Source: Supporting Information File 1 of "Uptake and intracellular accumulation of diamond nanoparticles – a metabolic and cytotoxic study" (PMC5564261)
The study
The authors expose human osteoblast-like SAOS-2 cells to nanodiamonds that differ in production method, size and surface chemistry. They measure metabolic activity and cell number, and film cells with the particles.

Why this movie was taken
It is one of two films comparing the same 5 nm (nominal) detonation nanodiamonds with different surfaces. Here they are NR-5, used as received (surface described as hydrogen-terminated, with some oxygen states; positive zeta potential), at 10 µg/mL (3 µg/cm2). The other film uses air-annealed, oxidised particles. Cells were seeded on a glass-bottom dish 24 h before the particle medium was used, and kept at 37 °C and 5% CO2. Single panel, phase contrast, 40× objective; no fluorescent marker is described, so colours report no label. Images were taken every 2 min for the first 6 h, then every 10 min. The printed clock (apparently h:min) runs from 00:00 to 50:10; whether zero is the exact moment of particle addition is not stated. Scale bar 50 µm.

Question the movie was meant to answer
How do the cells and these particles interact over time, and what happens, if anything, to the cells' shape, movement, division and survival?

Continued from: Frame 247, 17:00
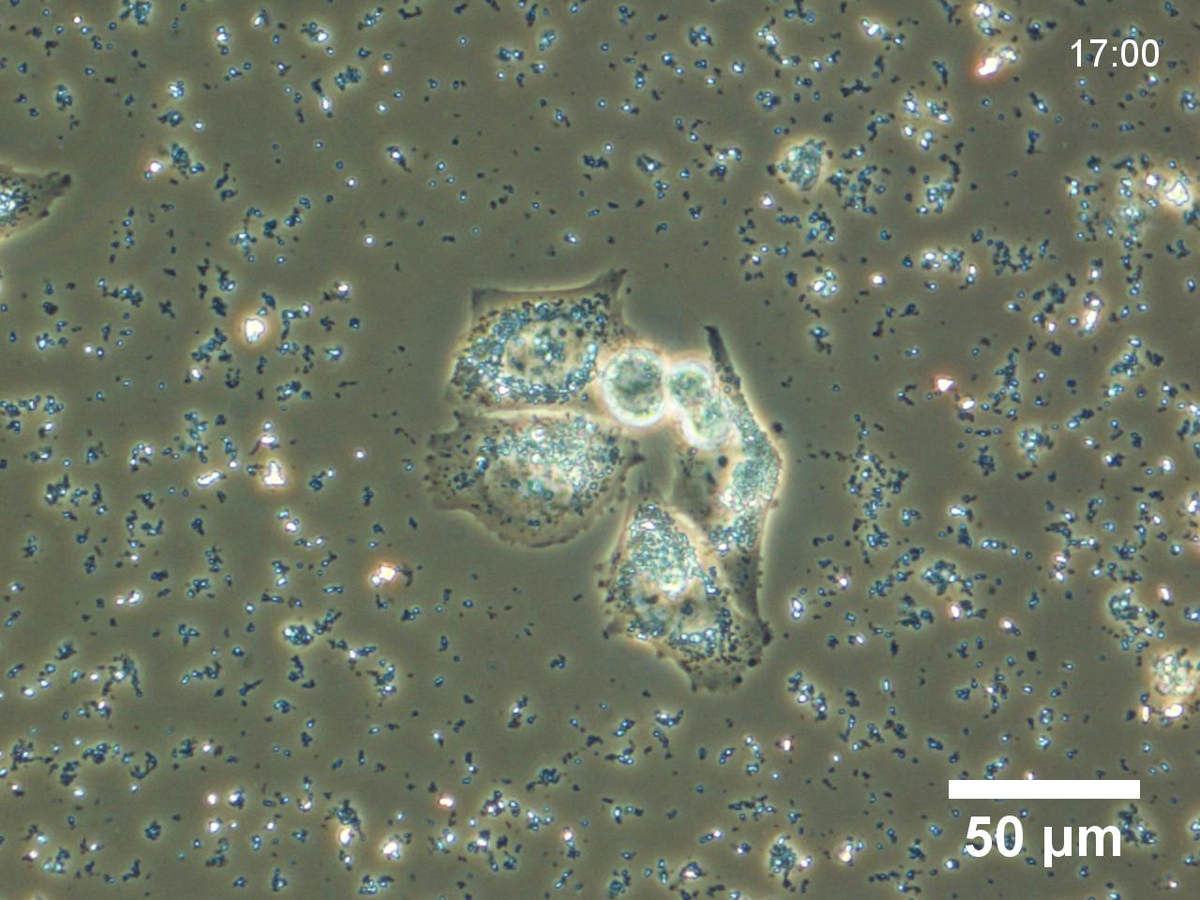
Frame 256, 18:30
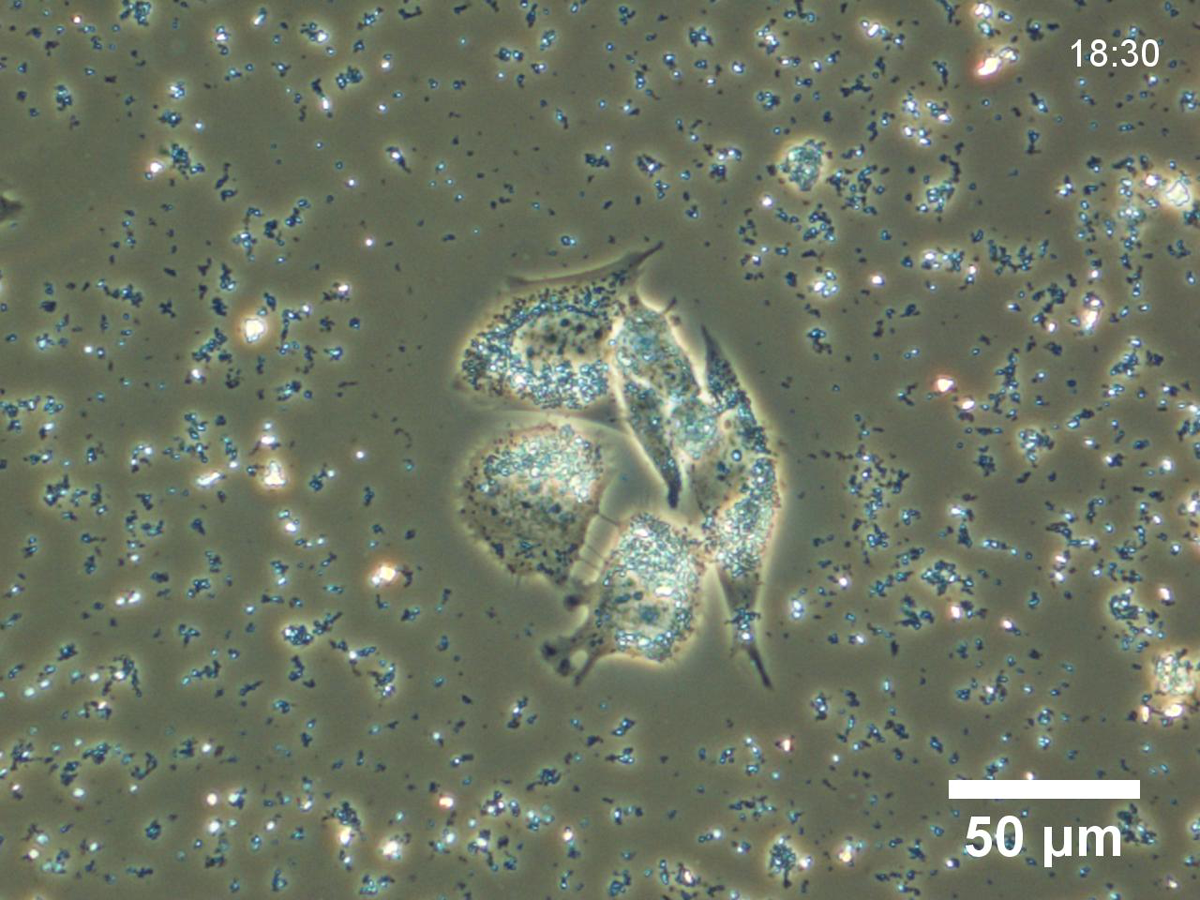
Both central cells divide, so the rounding was mitosis and death by blebbing is now unlikely. The right-hand pair leads: by 17:20 its daughters have moved apart, one flattening between its dividing neighbour and the long right-hand cell, the other still rounded lower down. The left-hand sphere acquires a waist by 17:30 and becomes two bright lobes by 17:40, as expected when an actomyosin ring closes. Its daughters lose their halos and flatten by 18:00, one as a pointed spindle, so adhesion recovers quickly. Granules remain with the daughters; division probably shares the load between them.

Meanwhile the long right-hand cell makes a third clear capture. Its tail tip touches a row of clumps at 18:00; most of the row moves about 12 µm toward the body within 10 min and about 22 µm by 18:30, although the tip stays extended. The cargo therefore travels along the process, probably on rearward-flowing membrane and actin, rather than by retraction of the whole tail.

The lower cell ruffles toward the lower-left cell. Their lamellae meet near 17:40, then draw back by 18:20, leaving thin strands across the gap, probably retraction fibres. This resembles contact inhibition of locomotion, though mutual pulling could also explain it. The loaded cells clearly retain division, adhesion and capture.

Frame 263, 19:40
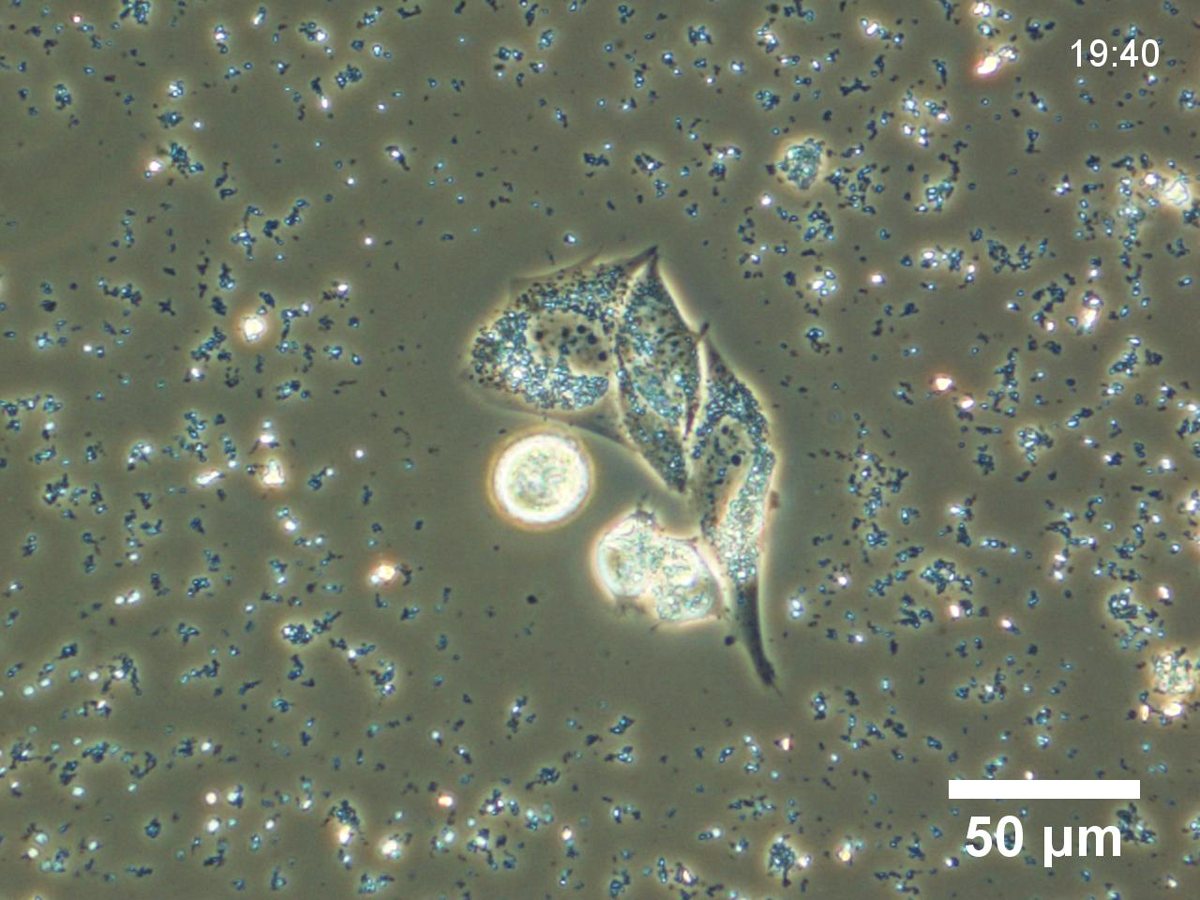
The two lower cells now enter mitosis almost together. The lower-left cell gathers in its fan from 18:40 and is a bright-rimmed sphere by 19:00. Its neighbour drops its ruffles, rounds by 18:50 while still tethered to the long right-hand cell, becomes notched at 19:30 and is two granule-filled lobes by 19:40. That is about 40 min from rounding to furrow, so spindle assembly and furrowing seem to work despite the load. The lower-left sphere has not cleaved, but it is too early to call this arrest. The lamellar withdrawal I compared to contact inhibition was perhaps partly the start of this rounding.

Almost no granules remain on the glass the cells vacated, so the load is internal or firmly bound to the cells. The long right-hand cell, which has not divided, keeps a visible nucleus with dark nucleoli and carries its captured clump about 17 µm further up the tail by 19:20, into the granule-filled body. Transport has slowed to roughly 0.3 µm/min, and the tip still stays out. The earlier daughters keep flattening beside it. Four closely timed divisions probably reflect shared ancestry, though chance is possible.

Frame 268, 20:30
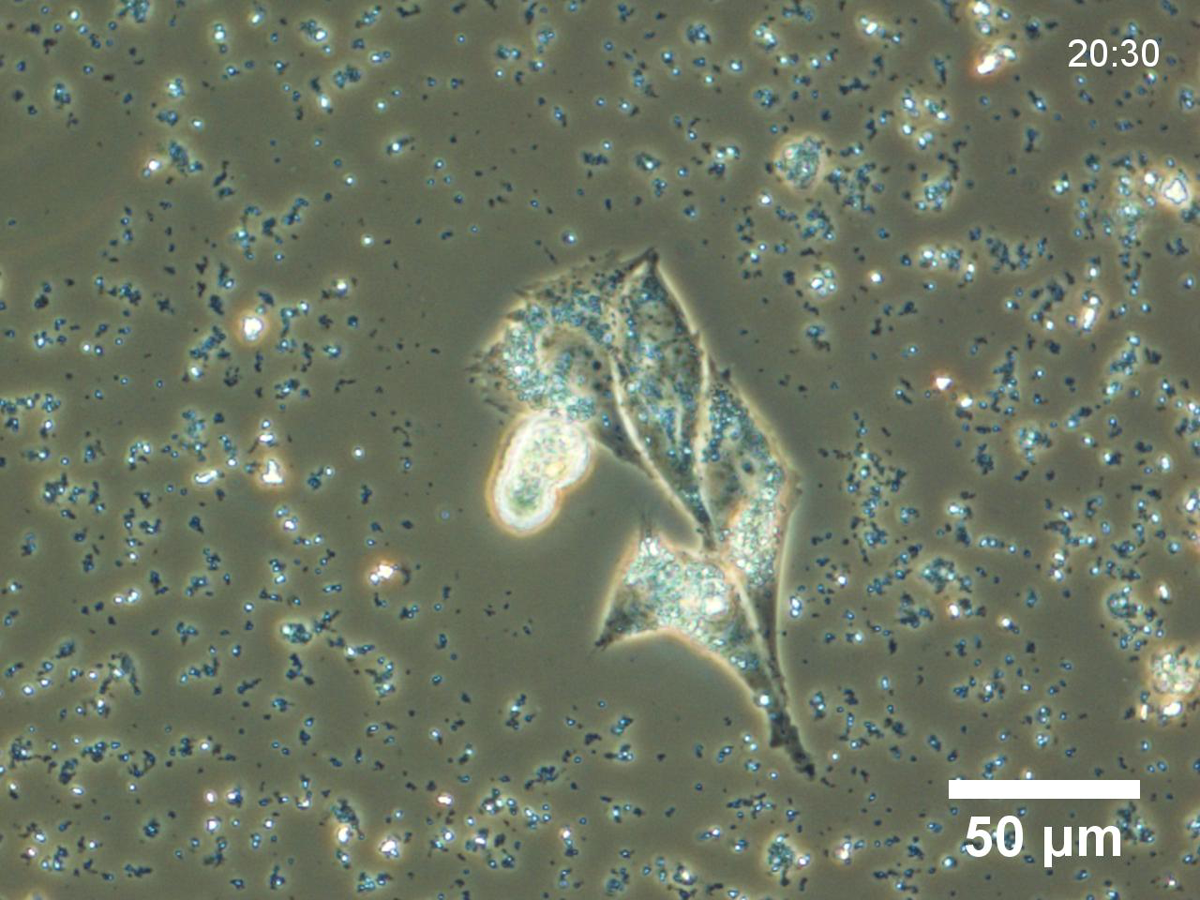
The last rounded cell finally divides, so its delay was a slower mitosis, not an arrest. The lower-left sphere stays round until about 20:00, lengthens by 20:20 and is pinched into two unequal-looking lobes at 20:30. That probably reflects anaphase elongation followed by closure of the actomyosin ring. It took about 90 min from rounding to furrow, against roughly 40 min for its neighbour. Late kinetochore attachment could prolong metaphase this way, but one pair of cells cannot show whether the particles contribute.

The neighbour's daughters regain adhesion within 10 min. They put out ruffled edges by 19:50 and pointed processes by 20:00, and by 20:20 one is a wedge and the other stretches along the long right-hand cell. Granules fill both bodies, so division has shared the load, though not measurably equally. The tapered tips beside them reach about 25 µm farther down, and the loaded long cell also ruffles briefly at its outer margin. Four of the island's six cells have now divided or begun to, with no visible death.

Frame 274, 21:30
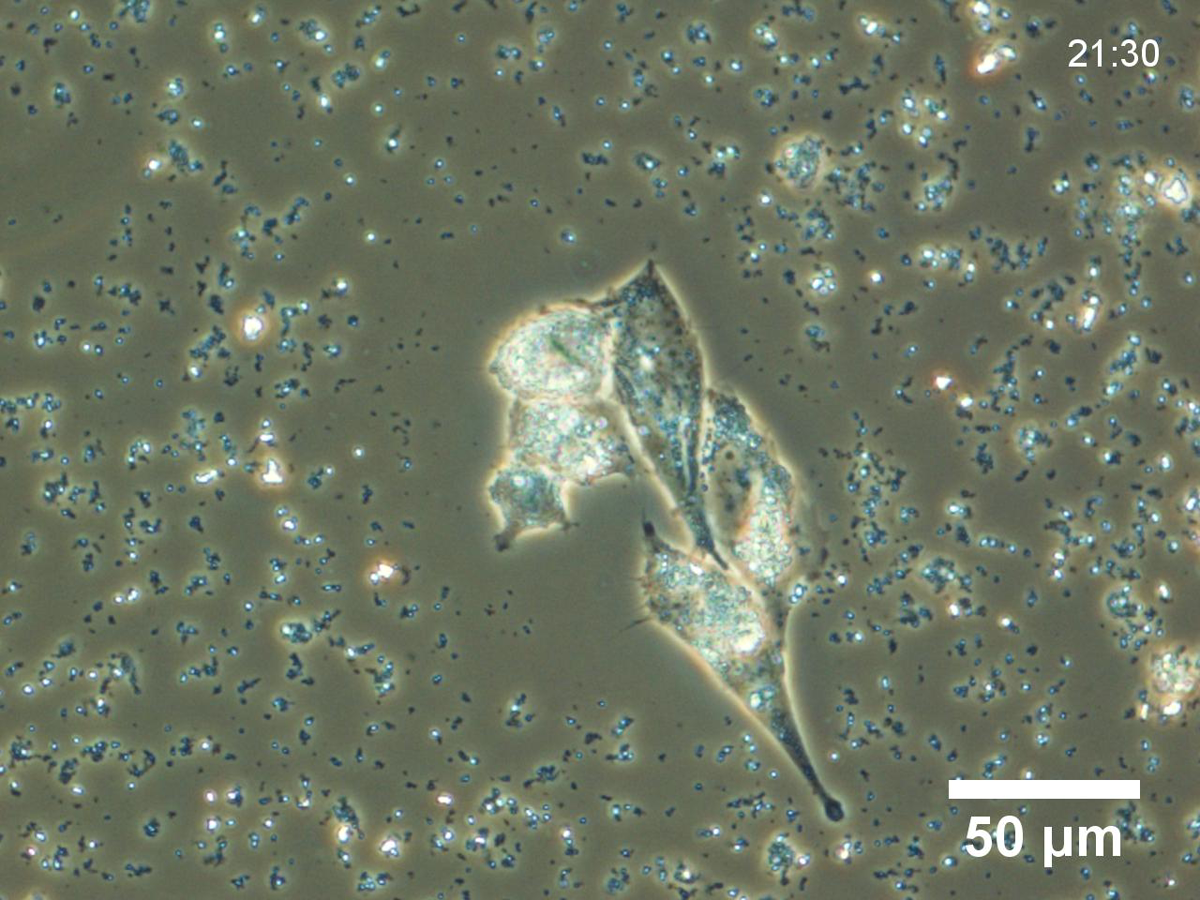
The upper-left cell is now entering mitosis despite its heavy load, the fifth cell of the island to do so. It withdraws its ruffled margin from about 21:00, thickens into a bright-rimmed dome by 21:20, and at 21:30 shows a dark bar about 10 µm long across its centre where its nucleus had been visible. This is probably a metaphase plate seen edge-on, with the spindle keeping granules away from it; anaphase would confirm it.

The slow lower-left division yields daughters of clearly unequal size. The larger flattens against the upper cell by 20:50, while the smaller stays round until about 21:00, then grips the glass through spiky processes. It also seems to carry fewer bright granules, so the load may be unevenly shared, though thickness affects that contrast. An off-centre spindle could explain this.

The lower cells keep protruding: the wedge-shaped daughter trades its point for a frilled edge, and the tapered tail lengthens by about 13 µm.

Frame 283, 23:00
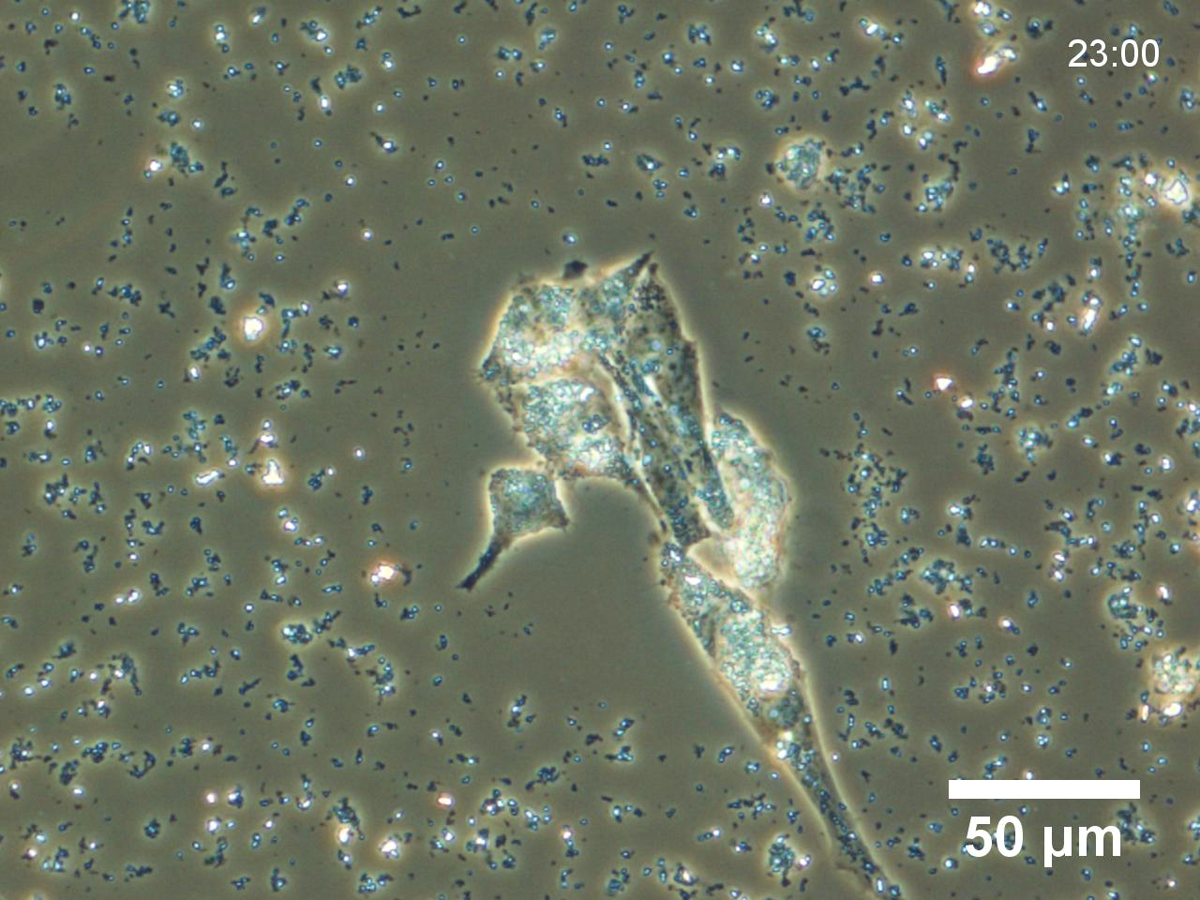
The upper-left cell completes the fifth division, which supports reading its dark bar as a metaphase plate. The bar is gone by 21:40, a furrow shows at 21:50, and by 22:00 a small round daughter lies opposite a flatter one against the upper cell, roughly across the bar's axis as spindle geometry predicts. The round daughter grips the glass through a pointed process by 22:20, ruffles at 22:40 and is spread by 23:00, both daughters still granule-filled. Adhesion and actin assembly clearly recover despite the load.

The right-hand cell behaves differently. At 22:00 it loses its visible nucleus, thickens, and dark, granule-free spheres stand at its outer margin; the largest grows from about 10 to 14 µm in 10 min, paling as it does. These are probably blebs swelling with water after membrane lifts from the cortex, a sign of stress or strong contraction, and they do not retract promptly.

The small lower-left daughter draws away from its neighbour and extends its dark tail about 15 µm, so the unequal division still produced a motile cell. The lower tail lengthens about 25 µm, to the edge of the field, while the wedge-shaped daughter reconnects with the cells above, leaving a pale gap beside the junction.

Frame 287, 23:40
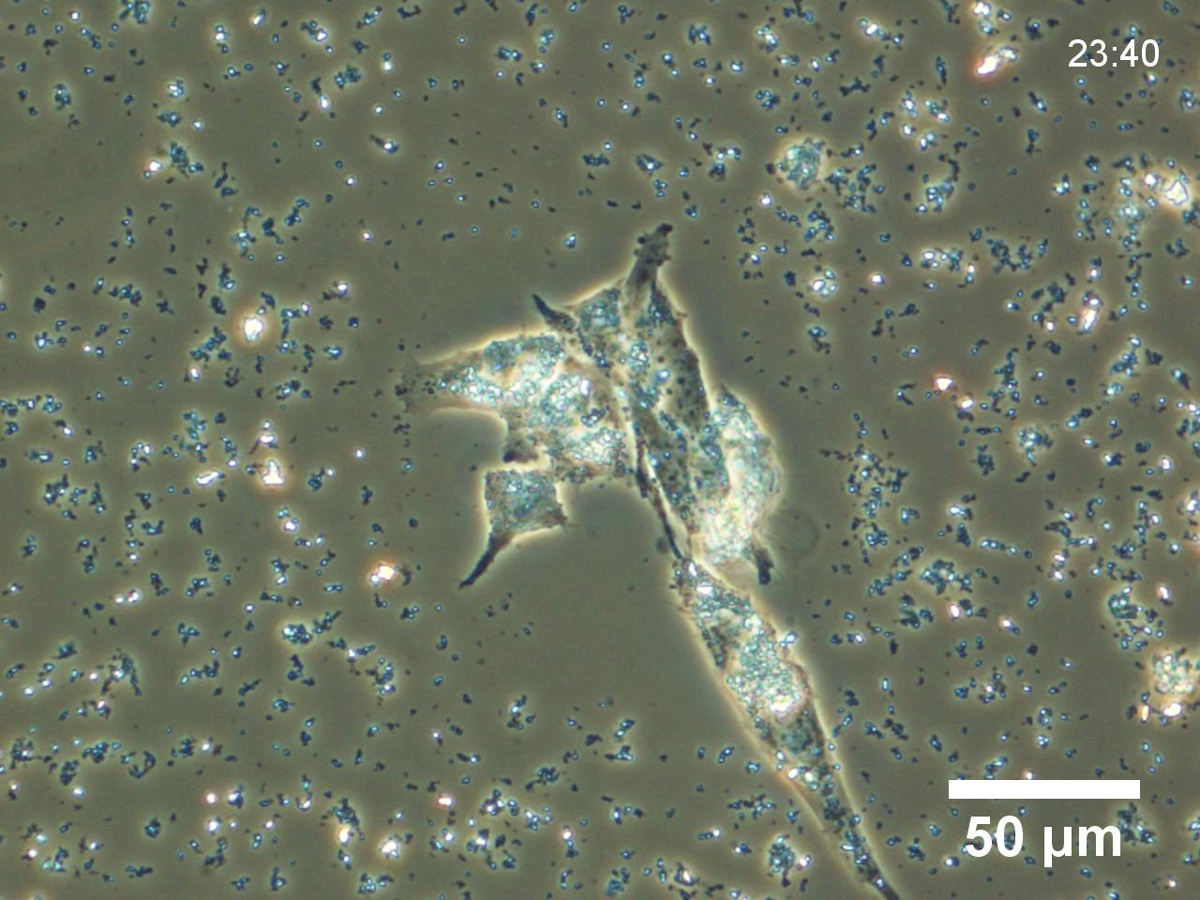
The cells have returned to exploring, each part of the island pushing outward separately. One upper-left daughter sends out a dark ruffled lobe by 23:10, and its front advances about 21 µm by 23:40, slowing from roughly 8 to 3 µm per 10 min as the lobe pales and flattens. Probably Arp2/3-driven actin assembly launches it, then new adhesions spread it against the glass. Bright granules follow into its base but leave the tip sparse, and no clump is visibly captured.

The slender central cell appears to thread its upper tip between neighbours, emerging as a dark spike at the island's edge by 23:30, so these contacts are loose enough to slide past. Beside it, the pointed top process lengthens about 8 µm.

The right-hand cell grows a dark process at its lower end and closes the pale gap beside its neighbours, although its large pale sphere still stands at its margin. Renewed protrusion shows that it survived the blebbing, at least for now. The small lower-left daughter stays put, its tail no longer growing.

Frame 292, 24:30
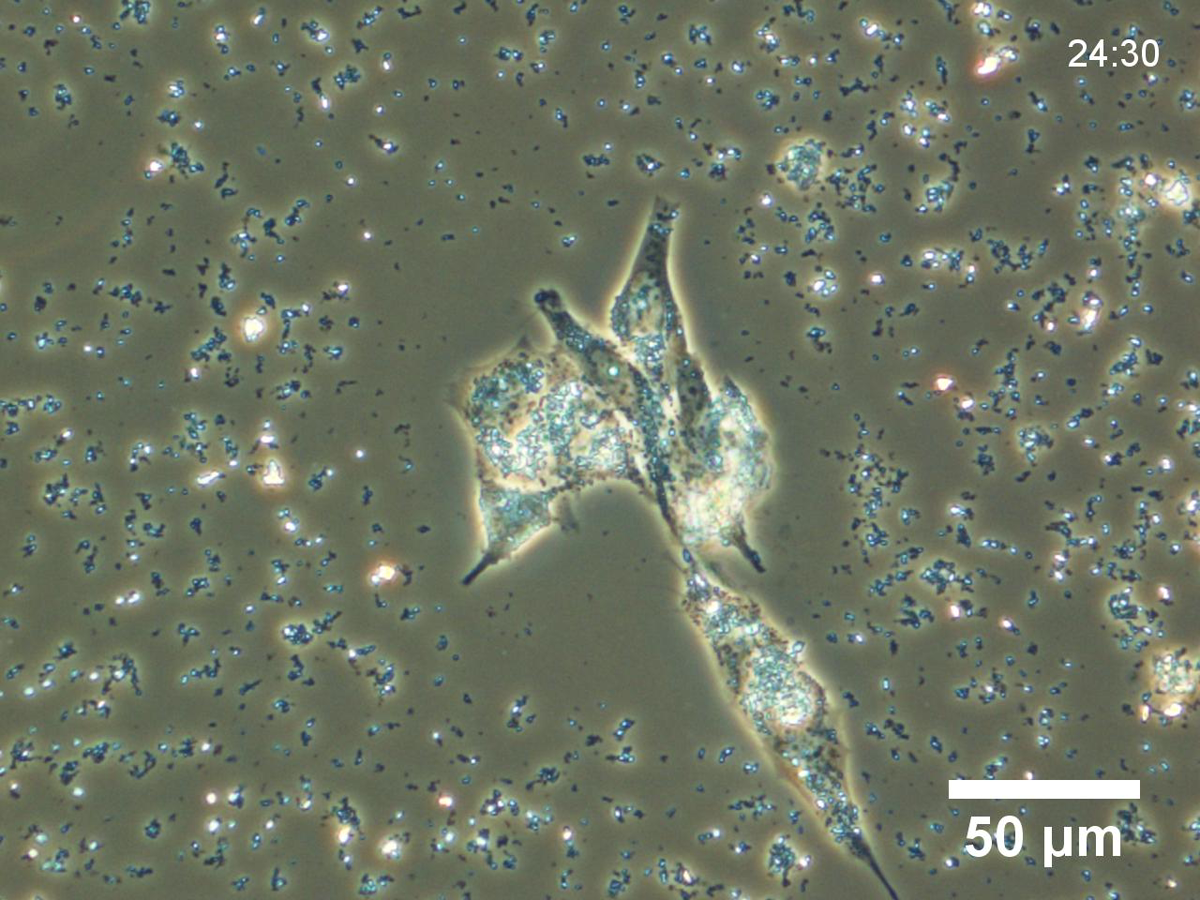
The upper-left daughter abandons its new front. The tip withdraws steadily from 23:50, about 15 µm by 24:30, leaving the cell compact, round-edged and packed with granules. The adhesions I proposed for its spreading were therefore short-lived, and actomyosin contraction probably pulled the lobe back. Its lower neighbour closes the gap between them by 24:10 but keeps its dark tail anchored, so contact recovers without full retraction.

The top cell, by contrast, follows its process. The tip advances about 8 µm and granules move up into its base, while a pale cleft opens between it and the slender cell. That cell is now visible as one continuous spindle from upper spike to lower tail, supporting the idea that it slid between its neighbours.

The long lower cell narrows at both ends, with fine strands, probably retraction fibres, near its upper neck. The pale, roughly 15 µm sphere that arose on the right-hand cell at 22:00 wrinkles and collapses by about 24:20, leaving fine threads. It was therefore a swollen membrane bleb rather than debris, and its parent cell keeps its process. No cell rounds or dies.

